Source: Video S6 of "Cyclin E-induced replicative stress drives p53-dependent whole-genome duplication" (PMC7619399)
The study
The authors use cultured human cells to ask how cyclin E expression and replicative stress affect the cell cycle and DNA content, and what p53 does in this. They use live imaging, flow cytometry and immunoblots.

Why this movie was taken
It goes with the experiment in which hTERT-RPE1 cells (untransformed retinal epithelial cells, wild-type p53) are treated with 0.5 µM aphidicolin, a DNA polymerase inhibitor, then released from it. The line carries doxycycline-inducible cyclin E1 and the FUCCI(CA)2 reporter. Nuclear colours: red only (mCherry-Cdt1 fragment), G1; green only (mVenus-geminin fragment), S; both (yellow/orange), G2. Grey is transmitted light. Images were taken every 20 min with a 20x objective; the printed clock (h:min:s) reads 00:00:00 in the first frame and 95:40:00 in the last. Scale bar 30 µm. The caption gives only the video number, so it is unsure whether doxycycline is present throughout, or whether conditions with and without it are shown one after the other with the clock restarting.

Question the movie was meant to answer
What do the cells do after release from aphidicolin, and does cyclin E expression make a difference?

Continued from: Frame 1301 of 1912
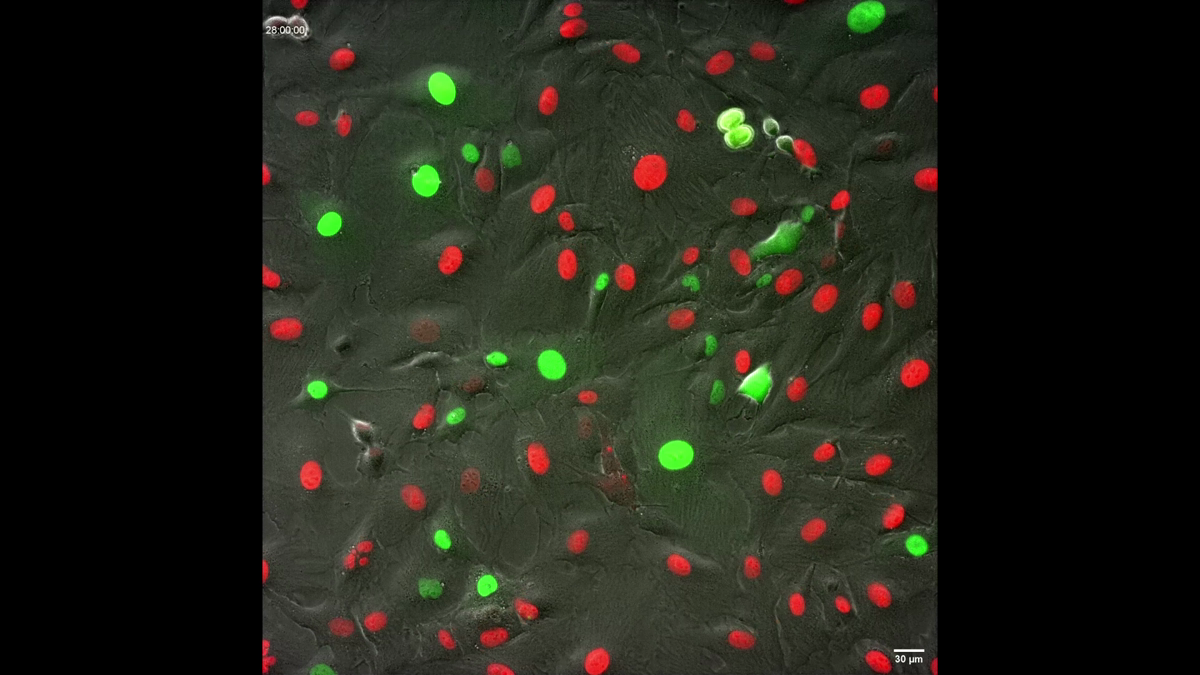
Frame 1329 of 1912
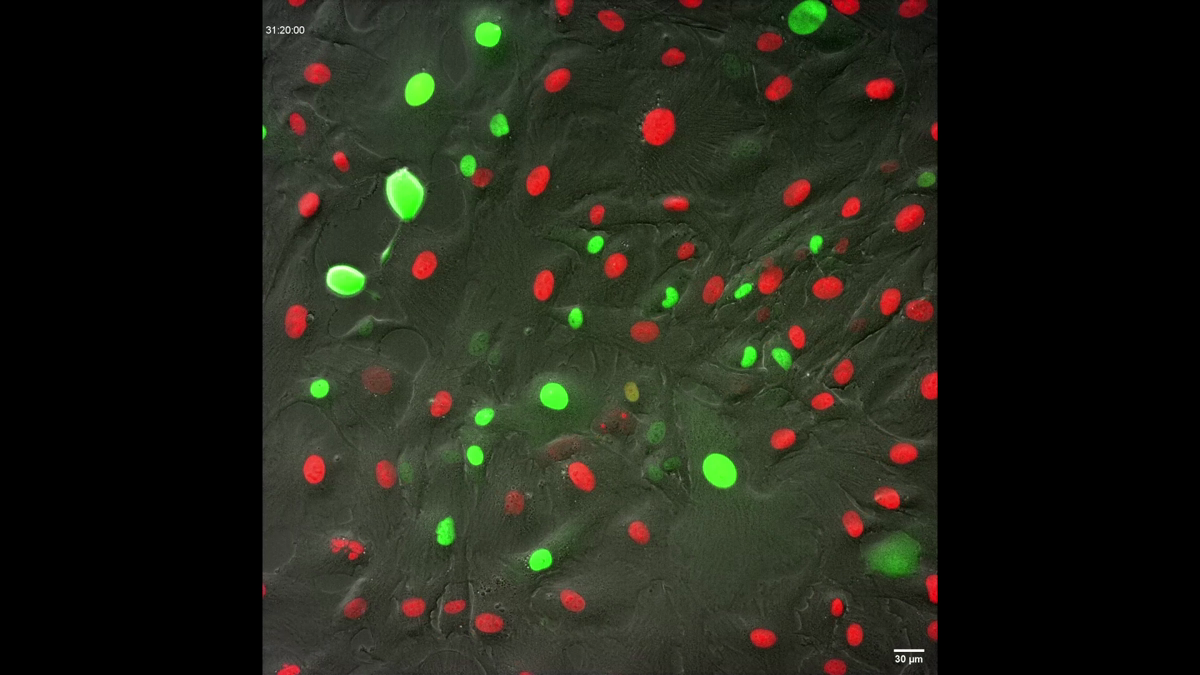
With doxycycline, large geminin-positive cells keep reaching mitosis while smaller cells start S phase behind them. Two large neighbours hold geminin in the nucleus until about 30 h, then leak it into the cytoplasm over 20-60 min. By 31 h both are rounded and filled with it, tethered by retraction strands, as after nuclear envelope breakdown with CDK1 active. A third large cell has released geminin but is still spread. Whether these three divide is not yet visible.

The touching pair loses its geminin by 28 h 40 min, supporting completed mitosis and APC/C activity. Faint Cdt1-positive nuclei lie there afterwards, and by 31 h faint geminin-only nuclei occupy similar places. If these are the daughters, their G1 was very short, as cyclin E1-CDK2 could cause, but tracking is uncertain.

Entry continues elsewhere: one small nucleus passes from Cdt1 alone to both fragments, several weak geminin nuclei brighten, and others appear faintly. Most Cdt1-positive nuclei do not change, so the arrest is only partly overcome.

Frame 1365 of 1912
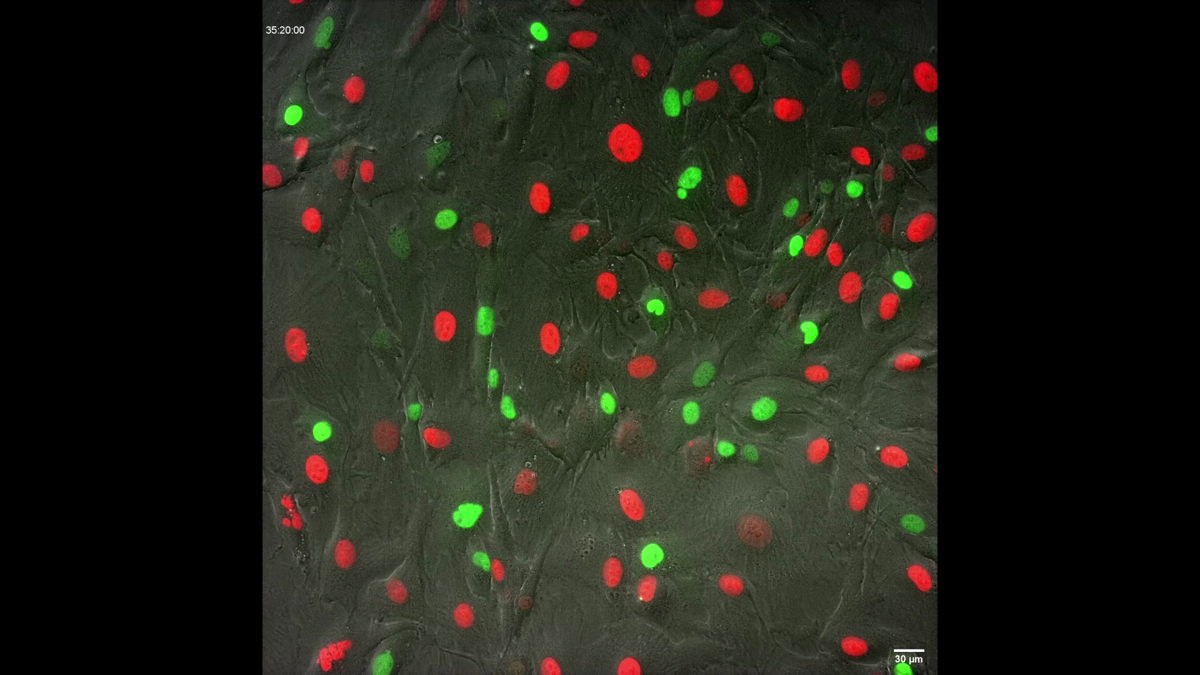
With doxycycline, S/G2 cells are now split between completing mitosis and skipping it. One large cell releases geminin into its cytoplasm at 32 h 40 min, rounds by 33 h and is a touching, geminin-free pair at 34 h, leaving faint Cdt1-positive nuclei. This fits CDK1 activation, then APC/C destroying geminin. At least one of the two cells rounded earlier also becomes a geminin-free pair by 32 h, and several smaller geminin-positive cells round, some forming pairs.

The largest geminin-positive nucleus does the opposite. It stays flat and single while geminin fades from 32 h 40 min, is faintly double-positive by 34 h, and then holds weak Cdt1 alone. APC/C-Cdh1 has probably activated in G2, so induced cyclin E1 does not prevent skipping.

Entry persists, with roughly 30 geminin-only nuclei. One double-positive nucleus completes its switch, and a lobed nucleus with a small satellite body steadily gains geminin, suggesting that abnormal nuclear shape does not block S-phase entry.

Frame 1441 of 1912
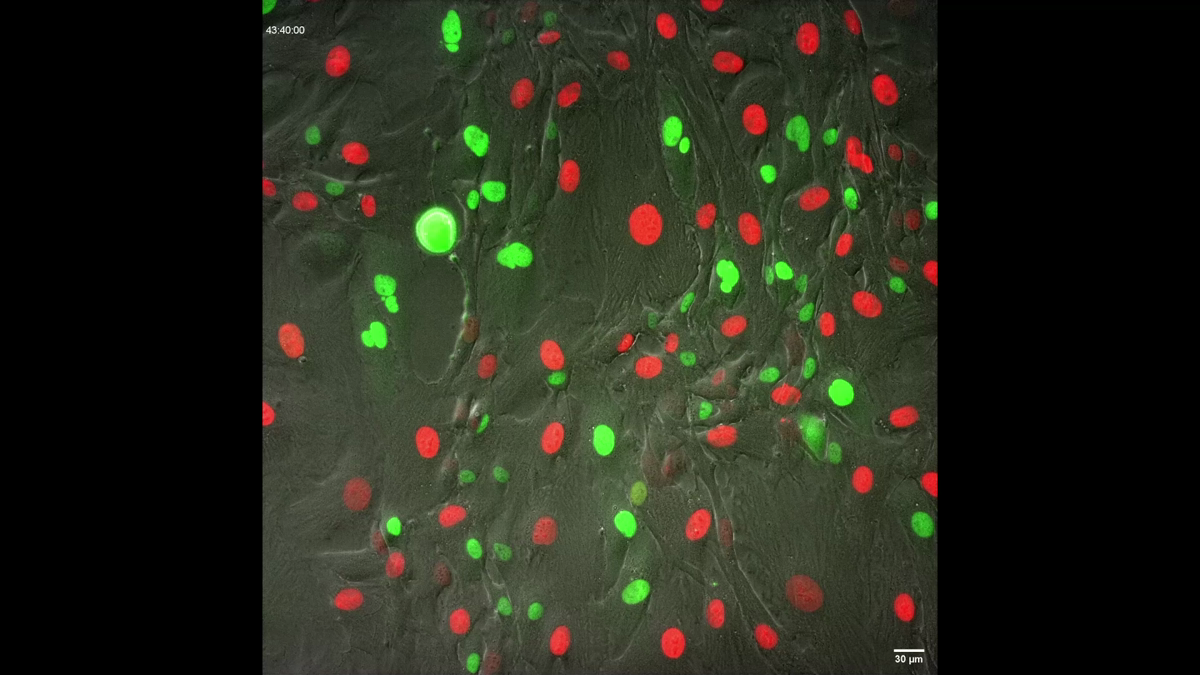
With doxycycline, the population keeps cycling where the control had collapsed to about four geminin-positive nuclei by 43 h: here more than 40 carry geminin at 43 h 40 min. Many are small and weakly labelled near recent divisions, so daughters may be re-entering S after a short G1, as cyclin E1-CDK2 could cause. One larger nucleus turns double-positive at 41 h, then geminin-only, the G1/S order.

Abnormal cells also advance. Two large nuclei gain geminin together and converge, then give way to one giant, rounded, geminin-filled cell, probably a binucleate, polyploid cell entering mitosis. A pair of lobed nuclei also brightens in step, and nuclei with satellite bodies hold strong geminin. A large lobed nucleus spills geminin into its cell at 39 h.

Geminin-free rounded pairs confirm more divisions; one cluster at 42 h has three bodies, perhaps a tripolar division. The mitosis-skipping nucleus stays single as Cdt1 strengthens, supporting a G1-like state. Cyclin E1 thus appears to permit proliferation without ensuring genome integrity.

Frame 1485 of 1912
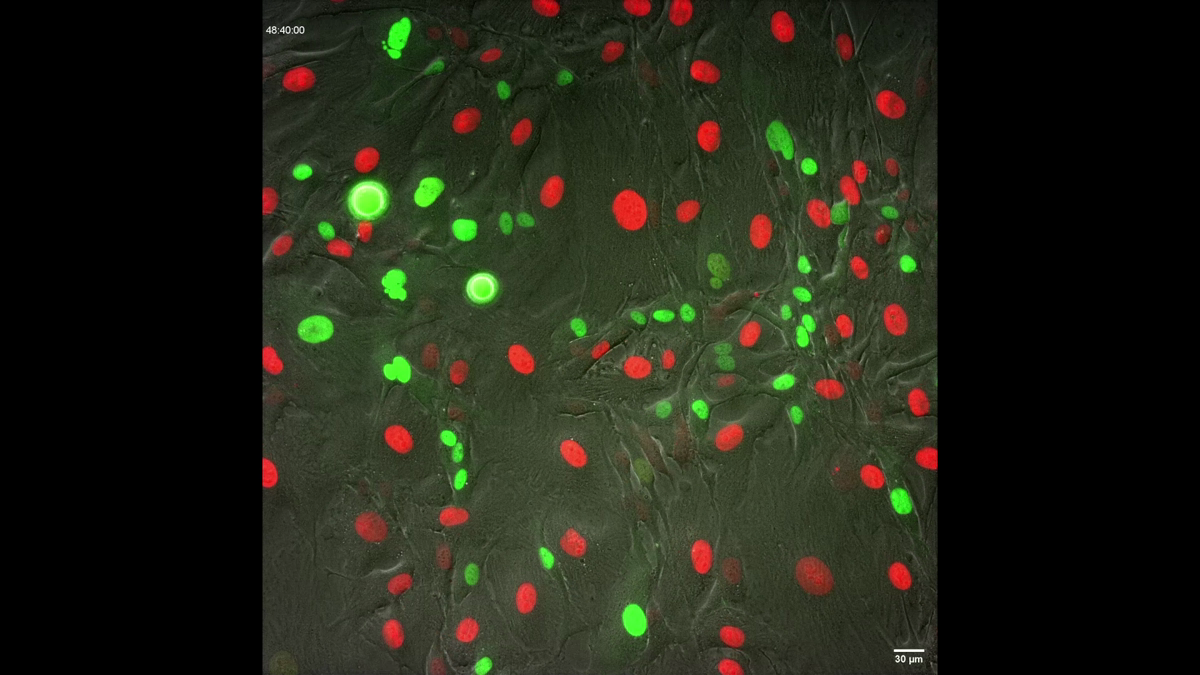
With doxycycline, S/G2 cells now differ sharply in how they leave the cycle. The giant cell, presumed polyploid, is caught in mitosis: it stays round and filled with geminin for at least 5 h, so APC/C has not cleared it. A lobed-nucleus neighbour rounds by 46 h 20 min and also stays that way. Extra chromosomes or centrosomes probably keep the spindle checkpoint active, though spindles are unseen.

Other cells finish quickly. One releases geminin at 45 h 20 min and is a three-bodied cluster an hour later, perhaps a second tripolar division. Another rounded cell becomes a geminin-free, refractile cluster within about an hour, consistent with division.

A lobed nucleus with a satellite instead skips mitosis: after 47 h 40 min its geminin fades to weak double-positivity without visible rounding.

New entry continues as well. One large G1 nucleus becomes double-positive by 44 h 40 min and geminin-only by about 48 h, a gradual G1/S switch that fits cyclin E1-CDK2 activity.

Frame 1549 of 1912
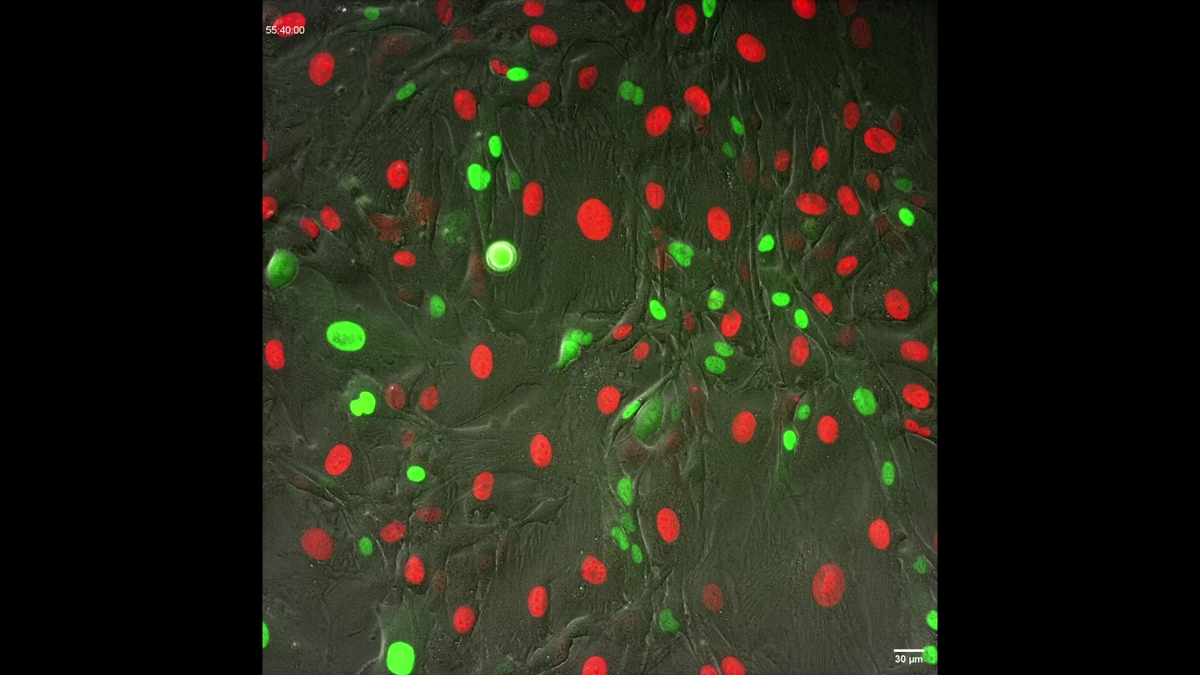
With doxycycline, abnormal cells keep leaving S/G2 by different routes, and prolonged mitosis can end in slippage. The giant rounded cell holds geminin until about 50 h, some 7 h after rounding, then loses it within an hour. It flattens into a cell carrying groups of small, faint Cdt1-positive pieces, as expected if APC/C acts without clean chromosome segregation and nuclear envelopes form around scattered chromosomes. The other rounded cell is still geminin-filled after more than 9 h, so its APC/C probably remains restrained by the spindle checkpoint.

Mitosis skipping is clearer elsewhere. A lobed nucleus with satellites stays flat while geminin drops after 52 h, and its separate pieces carry only faint Cdt1 by 54 h 20 min. Sudden APC/C-Cdh1 activation in G2, probably through p53-p21, fits this; the existing pieces persist because the nucleus was never rebuilt. The large lobed nucleus beside the giant cell also loses geminin without rounding by 51 h, keeping weak Cdt1. That Cdt1 then disappears and geminin rises again from about 53 h, so it seems to start a second S phase with no mitosis between, which would double its genome again.

Division continues too: a large lobed cell releases geminin by 52 h, and a rounded pair lies there at 53 h 20 min. About 40 cells remain geminin-positive.

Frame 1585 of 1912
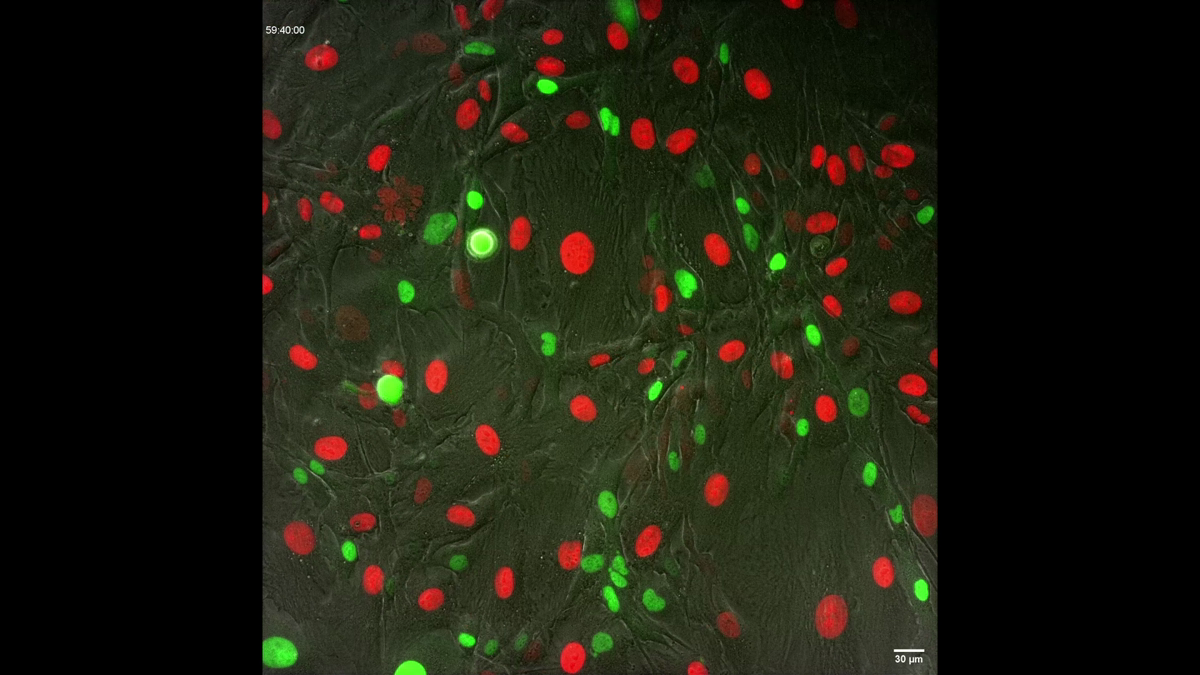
With doxycycline, cells still leave S/G2 by opposite routes, and the clearest mitosis skip yet appears here. One very large, flat nucleus is bright with geminin at 56 h, dimmer at 57 h and double-positive at 58 h, then holds only faint Cdt1 by 59 h 40 min, still single. APC/C-Cdh1 probably switched on in G2, perhaps through p53-p21, so it likely re-enters G1 with doubled DNA.

A cell with two paired geminin nuclei instead enters mitosis. Its nuclei give way to one geminin-filled cell within 20 min, which rounds by 58 h 40 min and has no geminin an hour later. Another cell becomes a touching pair before clearing geminin, supporting division. A deeply lobed cell rounds too, while the long-arrested cell remains geminin-filled after more than 13 h, suggesting sustained checkpoint restraint.

The small nuclear pieces left where the giant cell exited mitosis draw into one cluster and strengthen in Cdt1, so that cell probably survives slippage in a G1-like state with a shattered nucleus. Its neighbour, which lost geminin without mitosis, keeps gaining it, consistent with a repeated S phase.

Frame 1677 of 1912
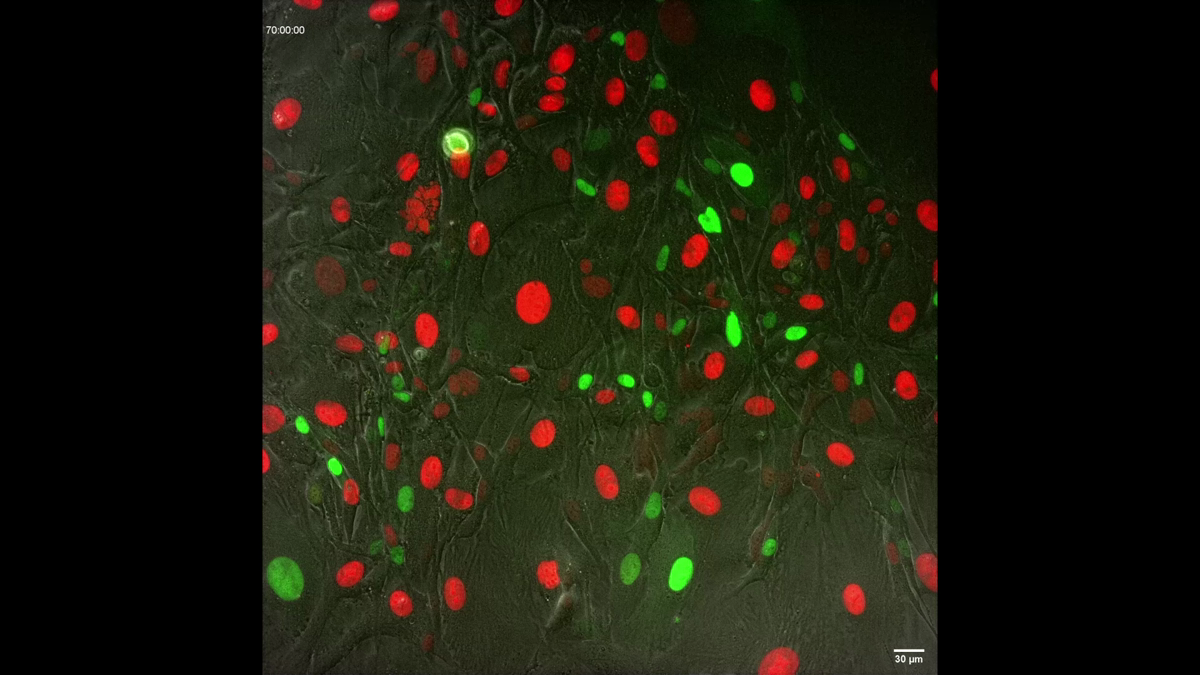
With doxycycline, S-phase entry continues, but many abnormal cells now drop out of S/G2 without dividing. One large lobed nucleus fades gradually from about 63 h and has lost its geminin by 70 h. A paired and another lobed nucleus lose theirs by 68 h, all without visible rounding, as expected if APC/C-Cdh1 switches on in interphase. Geminin-positive nuclei ease to about 35.

Two G1 nuclei show the opposite switch: each becomes double-positive, turns geminin-only within about 2-4 h, then brightens, so CDK2 activity still carries some cells into S.

A giant geminin-filled cell is round by 62-63 h, becomes irregular at 64 h and clears geminin by 65 h. Faint, lumpy Cdt1-positive material appears in its place rather than two clear daughters, so slippage seems more likely than division. The long-arrested cell stays round but its geminin dims unevenly while it drifts across a Cdt1-positive neighbour, so it may be dying rather than actively held by the checkpoint. Another geminin-positive cell shrinks to a bright body by 65 h, then leaves refractile remains, probably apoptosis.

The multi-piece nucleus strengthens in Cdt1, supporting survival in a G1-like state.

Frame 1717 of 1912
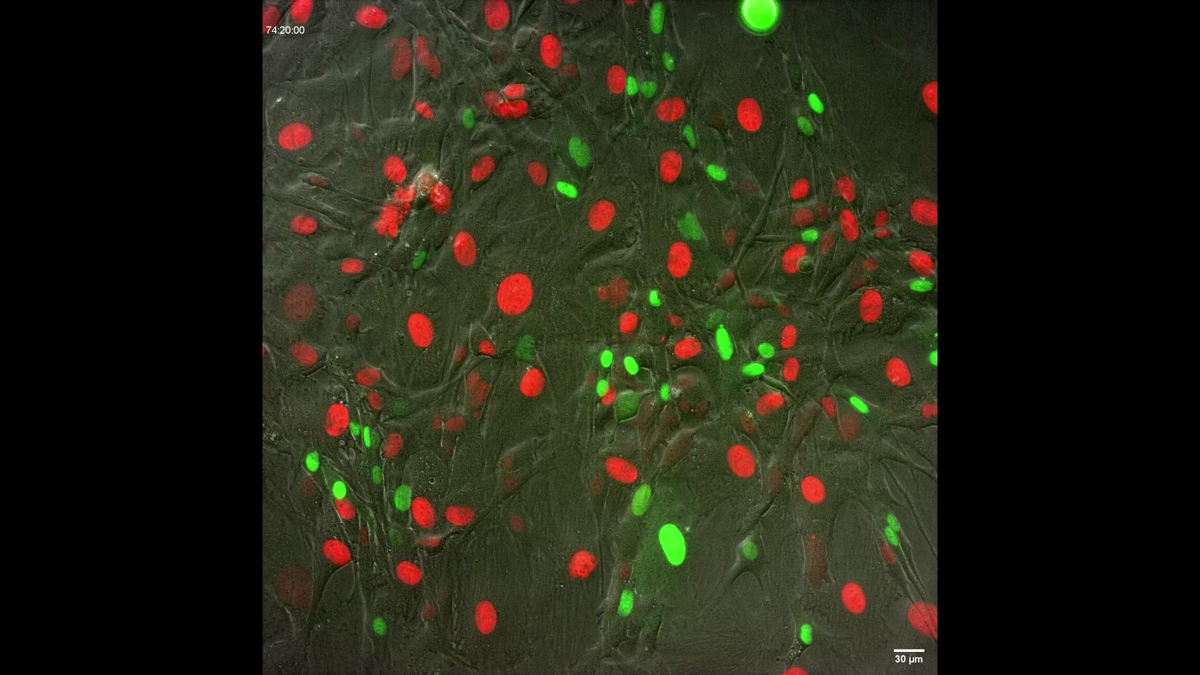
With doxycycline, the largest cells are still leaving S/G2 by mitosis or by skipping it, while about 40 cells hold geminin. One large nucleus retains geminin to 72 h, then spills it through an elongated cell by 73 h, which contracts by 73 h 20 min. That signal is gone an hour later without clear daughters, so mitotic exit is plausible but division is unproven. A neighbouring large cell spills geminin slightly later and is round and filled by 74 h 20 min, consistent with mitotic entry under CDK1.

Another very large nucleus stays flat and single while geminin fades, turns double-positive at 73 h 20 min, then holds faint Cdt1 alone: another skip, probably through interphase APC/C-Cdh1. A lobed nucleus also dims without rounding, perhaps beginning the same exit.

The long-arrested round cell loses geminin, turns refractile by 72 h and collapses irregularly, making death after prolonged arrest more likely than sustained checkpoint restraint. The multi-piece nucleus beside it keeps strong Cdt1.

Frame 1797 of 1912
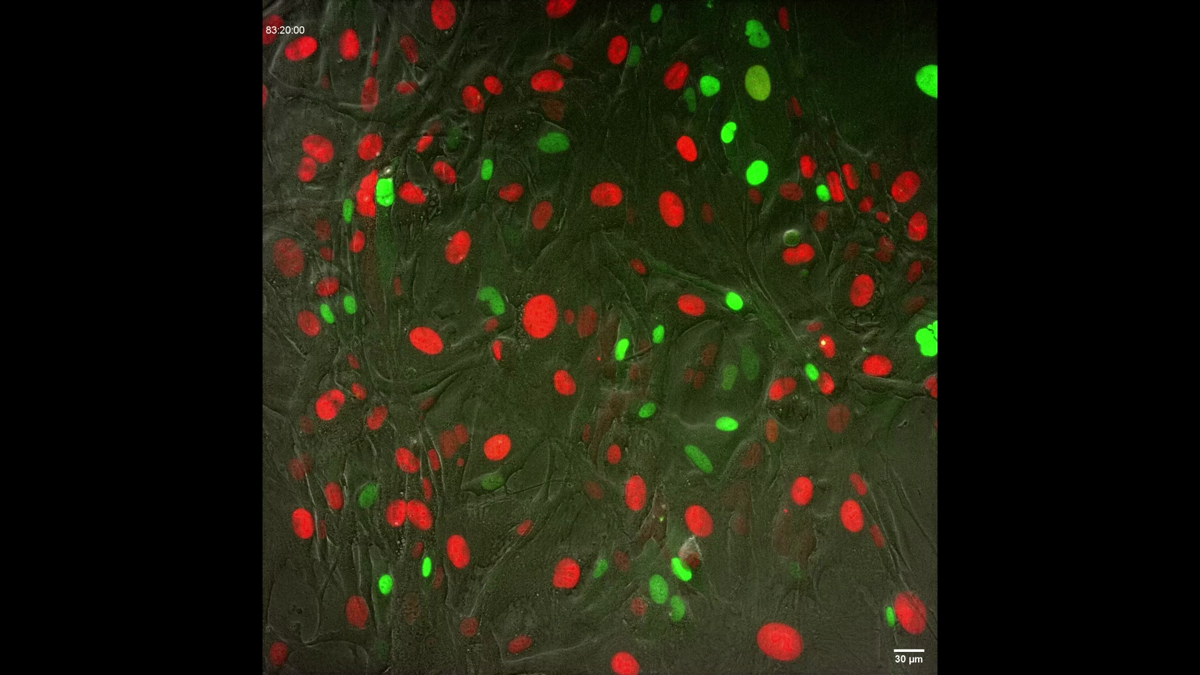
With doxycycline, enlarged G1-like cells keep entering S phase while S/G2 cells leave by mitosis, apparent skipping or death. One very large nucleus goes from Cdt1 alone to double-positive by about 77 h and geminin-only by 80 h. Another is double-positive now. Both follow the G1/S order expected as Cdh1 is silenced, consistent with cyclin E1-CDK2 activity.

The giant round cell clears geminin by 77 h 20 min. A second large cell still holds nuclear geminin at 75 h 40 min, spreads it through its body at 77 h 20 min and loses it by 78 h 40 min, as in rapid mitotic exit, though I see no certain daughters. Its smaller neighbour stays round and geminin-filled until 82 h, then only a refractile body remains, so prolonged mitotic arrest probably ends in slippage or death. A large flat nucleus dims without visible rounding, perhaps another skip.

A geminin-positive nucleus emerges beside the multi-piece nucleus, where I inferred death; either a neighbour moved in or that cell survived.

